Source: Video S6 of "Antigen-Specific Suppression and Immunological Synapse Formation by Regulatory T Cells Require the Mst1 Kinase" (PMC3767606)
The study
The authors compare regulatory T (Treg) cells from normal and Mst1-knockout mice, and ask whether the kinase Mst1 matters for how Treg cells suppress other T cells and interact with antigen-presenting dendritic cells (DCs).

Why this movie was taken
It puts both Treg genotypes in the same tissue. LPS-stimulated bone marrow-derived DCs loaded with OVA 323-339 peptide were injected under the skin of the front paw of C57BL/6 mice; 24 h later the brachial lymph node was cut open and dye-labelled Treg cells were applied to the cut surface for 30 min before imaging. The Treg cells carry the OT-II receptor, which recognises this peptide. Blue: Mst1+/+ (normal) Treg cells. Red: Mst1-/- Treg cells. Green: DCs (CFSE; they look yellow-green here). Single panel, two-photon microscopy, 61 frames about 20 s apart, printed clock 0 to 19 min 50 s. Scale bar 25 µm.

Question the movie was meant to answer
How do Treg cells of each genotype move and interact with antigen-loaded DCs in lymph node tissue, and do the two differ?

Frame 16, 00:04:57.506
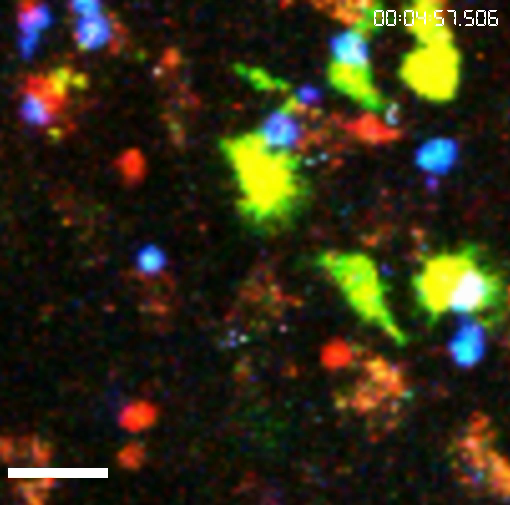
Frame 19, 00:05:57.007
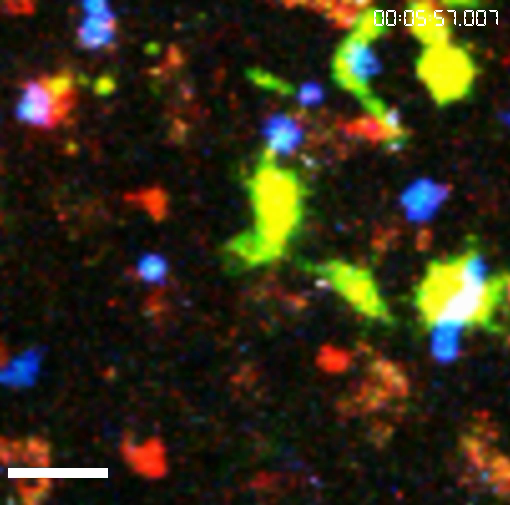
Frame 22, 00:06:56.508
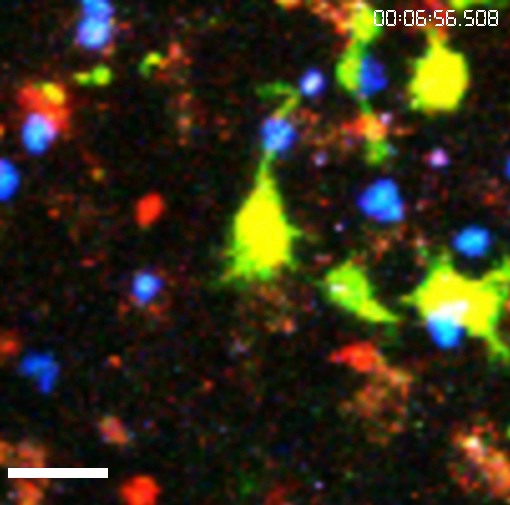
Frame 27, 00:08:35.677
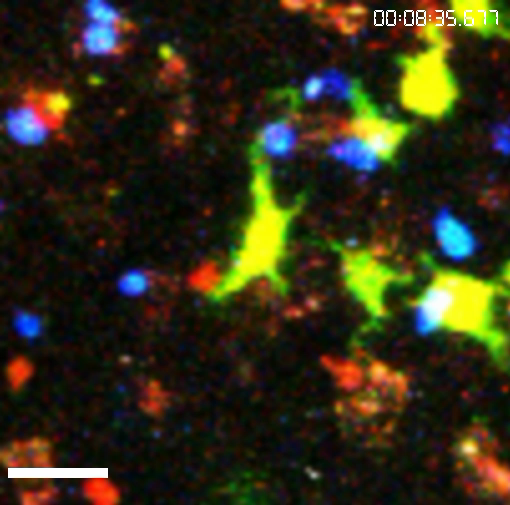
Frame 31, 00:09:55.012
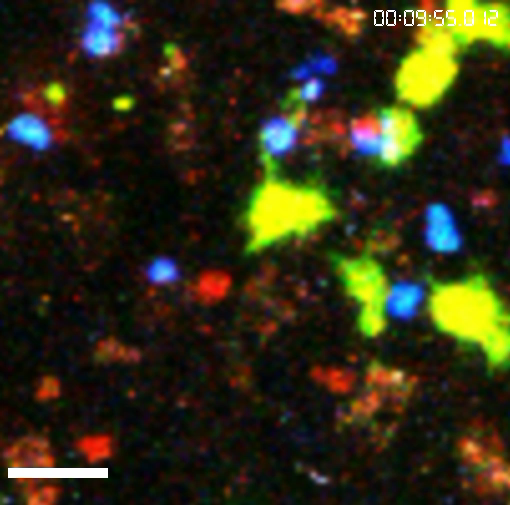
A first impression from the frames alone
The most stationary Treg cells of both genotypes sit on the same autofluorescent tissue structure, which may be a hidden third partner. Seen: a mottled strand spans from the tethered normal cell to the near-stationary knockout cell in most close-ups, and the small normal-cell body lies beside it. From about frame 31 all three shift a little in a similar direction while the autofluorescent patch below the lower DCs seems to stay put, as if they ride one local structure. Other long-lingering Treg cells (the upper-left group, and a knockout cell at the edge of the lower patch in roughly frames 18-43) also lie on autofluorescent patches, while cells in clear tissue wander. Inference: a resident macrophage or stromal cell may hold Treg cells without needing Mst1. The 20-minute normal 'DC contact' and the eight-minute knockout exception could then both reflect this holding, with DCs passing by. This goes beyond the notes, which said nearby tissue may hold the cell but did not link it to a shared structure. Autofluorescence shares the knockout channel, so co-location is easier to trust for normal cells.

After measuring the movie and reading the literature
Slow regulatory T cells near glowing tissue: cause untested
In this one movie 6 of the 9 slowest regulatory T cells, and none of the 21 faster ones, stay beside autofluorescent tissue patches, but nothing shows that the tissue holds them: a dendritic cell process touches the best example throughout, and another movie of the paper shows no such link.

The claim is that the stillest Treg cells of both genotypes share autofluorescent tissue, which may hold them without Mst1. The tests that would show holding (depth, cell identity, viability, depletion) cannot be run on this movie, and the one testable sister movie came out negative.

The structure is real. A mottled strand lies between the tethered normal cell and the near-stationary knockout cell in frames 14-61. Its colour is closer to other tissue patches than to knockout cells, least clearly in the earliest window.

The association is real in the pooled count: 6 of 9 slow cells are within 5 um of a patch, against 0 of 21 faster ones; shifted patches give 2.0 of 9 (p=0.009). It holds when the cell's own area is excluded (p=0.009), but fades to p=0.255 when the near-stationary knockout cell, small bodies and upper-left cells are left out. Within genotypes it is 4 of 7 slow normal and 2 of 2 slow knockout cells, with rank p of 0.054 and 0.097; other normal-cell tests gave 0.10-0.25. Three slow cells are away from patches. Several tests were run, the cut-off was chosen afterwards, and the cells were first noticed in this movie.

The shared shift is not good evidence. An unrelated patch drifts the same way by about half as much, others differ, and tethered and knockout steps are uncorrelated.

One tethered cell is parked: 21 um of path against 88 um for the DC body. Yet bright DC signal reaches it in 56 of 61 frames, so a DC process is a sufficient explanation, though not a proven one.

Slow cells are mixed. Small round bodies carry red inside themselves; upper-left cells sit in broad red areas. Damage or capture by phagocytes is inferred, not shown.

In S5, 33 naive-cell tracks and 5 knockout Treg tracks show no patch-speed relation; S4 has too few patches. Normal Treg cells among patches were seen only in S6.

The paper does not report this. Figure 5E shows this tethered cell as its normal contact, strand unmarked. That is a caution about one illustrative cell, not about the pooled Figure 5A or in vitro data.

T-cell use of stroma in slices and stationary phagocytes are known. I commit to a mixture of ordinary causes (about 60%), with holding of live cells by a third partner at about 18%.

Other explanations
1. A resident macrophage or stromal cell holds live Treg cells without Mst1 (about 18%). For: 6 of 9 slow against 0 of 21 faster cells near patches, both genotypes; the parked cell does not follow the DC body; lower KO cell away from DCs. Against: within-genotype tests p 0.054-0.25; 3 of 9 slow cells away from patches; dropping the named cells removes the effect; S5 negative.
2. Damaged cells and corpses at phagocytes: part of the mixture, likely for upper-left and small bodies (about 30% as their main cause). For: checks. Against: the tethered cell and near-stationary KO cell are full-sized; no viability label.
3. DC process arrests the tethered WT cell (about 55% for that cell). For: 56 of 61 frames. Against: weak following of the DC body (r about 0.3).
4. Chance or projection overlap as the whole story of the association (about 20%). For: one movie, cells chosen by the reader from the same movie, several tests run. Against: pooled p 0.007-0.009.
5. Whole-field drift explains the shared shift: about half of it.
6. Strand is a KO cell tail (about 10%): slope 3.3 in the earliest window leans that way; 2.8 and 1.7 do not.

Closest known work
Nearest: PMC4865483 (opened at passages), review including the lymph-node slice method: T cells use FRC networks and LFA-1/ICAM-1; strong integrin activation or anti-CD3 stops migration on stromal monolayers. Same: slices, stroma as substrate for T cells. Differs: stroma mainly promotes motility; no holding of Treg cells at autofluorescent patches. Left as new: only a correlation in one movie, 6 of 9 against 0 of 21.
PMC7614509 (opened at passages): stationary CD169-lineage macrophages capture apoptotic B-cell fragments. Same: stationary resident cell with captured bodies. Differs: germinal-centre B cells, labelled macrophages.
PMC6682365 (opened at passages): OT-II cells arrest on LPS-stimulated peptide-loaded BMDCs. Same: DC preparation and receptor. Differs: naive cells, no patches.
PMC4755752 (not opened; search): FRC-derived LPA and T-cell motility.
Searches for Treg contacts with resident macrophages found no match.

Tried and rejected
Rigid drift correction: landmarks disagree, so the upper landmark was used. Riding together: no step correlation for tethered-KO; small WT-KO and strand-KO show about 0.5 in y only. WT-only shifted-patch tests by overlap or blurred red: p 0.10, 0.12, 0.25; by distance p 0.054. All are reported because the answer depends on the measure; the pooled test was run last and is not corrected for multiple tests. Red inside blue cells against speed (rho -0.57, p 0.009, n=20 tracks): fragments of the same cells and internal red, so not evidence of holding. Self-signal of slow cells in the patch mask: partly excluded by the 5-9 um annulus. Red tracks that are patches were removed by eye. Not possible here: depth, viability, cell identity, depletion.

